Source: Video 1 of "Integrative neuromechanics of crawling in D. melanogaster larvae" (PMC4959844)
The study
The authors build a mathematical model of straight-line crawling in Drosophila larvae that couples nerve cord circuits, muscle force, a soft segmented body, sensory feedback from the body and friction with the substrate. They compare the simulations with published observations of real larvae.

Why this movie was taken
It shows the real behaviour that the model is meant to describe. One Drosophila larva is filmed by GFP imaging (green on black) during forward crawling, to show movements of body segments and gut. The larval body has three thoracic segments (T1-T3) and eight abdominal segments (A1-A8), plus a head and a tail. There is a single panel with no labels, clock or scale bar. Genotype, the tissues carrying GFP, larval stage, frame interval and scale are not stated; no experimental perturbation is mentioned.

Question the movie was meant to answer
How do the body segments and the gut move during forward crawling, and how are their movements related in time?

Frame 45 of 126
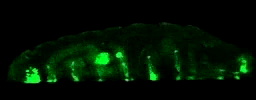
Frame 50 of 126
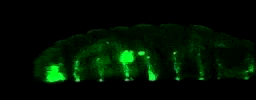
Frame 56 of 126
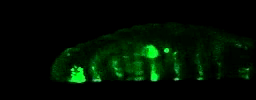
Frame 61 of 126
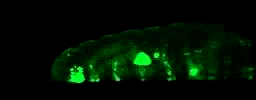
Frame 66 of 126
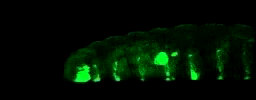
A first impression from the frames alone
The gut-to-tail link appears to shorten and lengthen twice per stride. Read by eye from the sampled frames, the distance from the tail's ventral mass to the small internal body does not follow one cycle per stride. It is long just before the ventral tail lets go (about frames 49, 66, 86), short during the joint slide (52, 71, 93), longer again after the tail stops (56, 73-76, 97), and shortest after the recoil (59, 79, 103). The rear margin used as reference gives the same double pattern, so late ventral release alone does not explain it. The notes describe each piece separately but not as a two-per-stride rhythm. Inference: two different drives act on a compliant gut each stride, namely tail pull-in followed by squeeze from the wave. A model in which the gut is a rigid piston tied to the tail would not produce this.

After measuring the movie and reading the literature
Larval gut-to-tail distance cycles twice per stride
In one crawling fly larva, in 3 of 3 complete strides, the distance between the tail and a bright spot inside the body (probably on the gut) rose and fell twice per stride; what force causes this was not tested.

What cannot be settled comes first: this is one larva, without clock, scale, gut marker, force or pressure record, and the other movie opened is a simulation without a gut. Cause is therefore untested.

The source paper rests part of its model on the "visceral piston", in which gut, head and tail advance together ahead of the body wall. The first reader saw the distance from the tail to a small bright internal body rise and fall twice per stride. Frame-by-frame tracking confirms it in 3 of 3 complete strides. Against the tail mass there are two maxima per stride at every threshold from 1.5 to 6 px, and against the rear margin up to 5 px. A ventral body-wall patch followed in the same way shows one cycle in 3 of 3 strides, so the method does not manufacture the doubling. Weaker points: by the rear margin the first shortening is only 5-7 px and part of the count is lost at 6 px; for the large body measured to the tail mass the once-per-stride part is the larger one.

The motion has four phases. The body creeps forward 14-20 px while the ventral tail mass is almost still, beginning before the rear margin moves. The tail mass then steps 37-44 px and the body only 22-33 px. After the tail stops the body coasts 5-11 px. It then jumps back about 11 px, as the ventral wall beneath it swings forward. The two onsets fall within two frames of each other in 4 of 4 passages, the exact lag depending on threshold.

The interpretation is partly supported. A rigid tie between body and tail is excluded in this larva, and a squeeze by the wave fits the timing of the recoil. But two drives are not required: one sweep and one recoil, combined with the tail's abrupt step, give two maxima in 3 of 3 strides. Nor are they excluded: with the tail smoothed to one component and the body's full waveform kept, two maxima remain in 2 of 3 strides. The first account also omits the creep.

The small body moves with the large one and so speaks for viscera; calling it gut is an inference. All eight source figures were opened, and none plots gut motion. The source, the nearest paper opened, already says that the gut moves ahead of the wall. What is left as new is the measured two-cycle distance and the recoil. Heckscher et al. 2012 could not be opened and may describe them. I judge it a real but modest refinement.

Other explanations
(a) Two drives, tail pull-in then wave squeeze (first reader). For: recoil falls within 2 frames of local wave arrival, 4 of 4; two maxima survive a smoothed tail in 2 of 3 strides. Against: it leaves out the creep before the tail mass moves (3 of 3), and the count is obtained without a double-peaked body motion (3 of 3). As the full account 0.3; cause untested.
(b) Late ventral release or shape change of the tail mass. Against: rear margin, tail base and tail top give the double pattern. For: part of the swing does depend on the reference, as the first shortening is smaller by the rear margin. As the full account 0.03.
(c) Tracking, blur or codec error. Some frames are smeared (47, 57-58, 69, 99-100), but swings are about ten times the noise and the control patch is single in 3 of 3 strides. 0.02.
(d) The body is fixed to the ventral wall. Against: it moves back while the patch moves forward 20-31 px, 3 of 3 full recoils. Attachment to lateral or dorsal wall was not tested. 0.05.
(e) The body is not gut but gonad, fat or other viscera. The large neighbour has the same extrema, so both move as viscera; identity cannot be tested here. 0.3.
(f) Active gut peristalsis. Recoil is locked to the crawling wave; not tested directly. 0.05.

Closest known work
- PMC4959844 (source, opened): nearest paper opened. Same movie; gut leads the body wall in the piston phase. Left as new: the frame-by-frame gut-tail distance with two cycles per stride, creep, coast and recoil.
- Heckscher et al. 2012: origin of the movie; known only through the source. Two guessed ids were not in the open collection; it may already describe this.
- Simon et al. 2010 (Manduca visceral piston): not found by search, known only through the source.
- PMC9199175 (opened by keyword): piston phase kept as equal head and tail velocity; no gut motion in those passages.
- PMC6624193 (opened by keyword): gut autofluorescence excluded from imaging.
- PMC10075400, PMC10499525, PMC5907184, PMC12015574, PMC12021124 (opened by keyword): no match for visceral or piston terms.

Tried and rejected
Tail-mass shape and late release: other references give the same count. Tracking noise and prominence choice: count stable to 5 px, with exceptions listed. Repeated frames: none between 26 and 100, minimum mean difference 2.64 grey levels at frame 82. Two drives as a requirement: rejected, but not excluded. Exact same-frame onset of recoil and wave, stated in my first draft: withdrawn, as it depends on threshold. A simulation as comparison: no gut drawn.

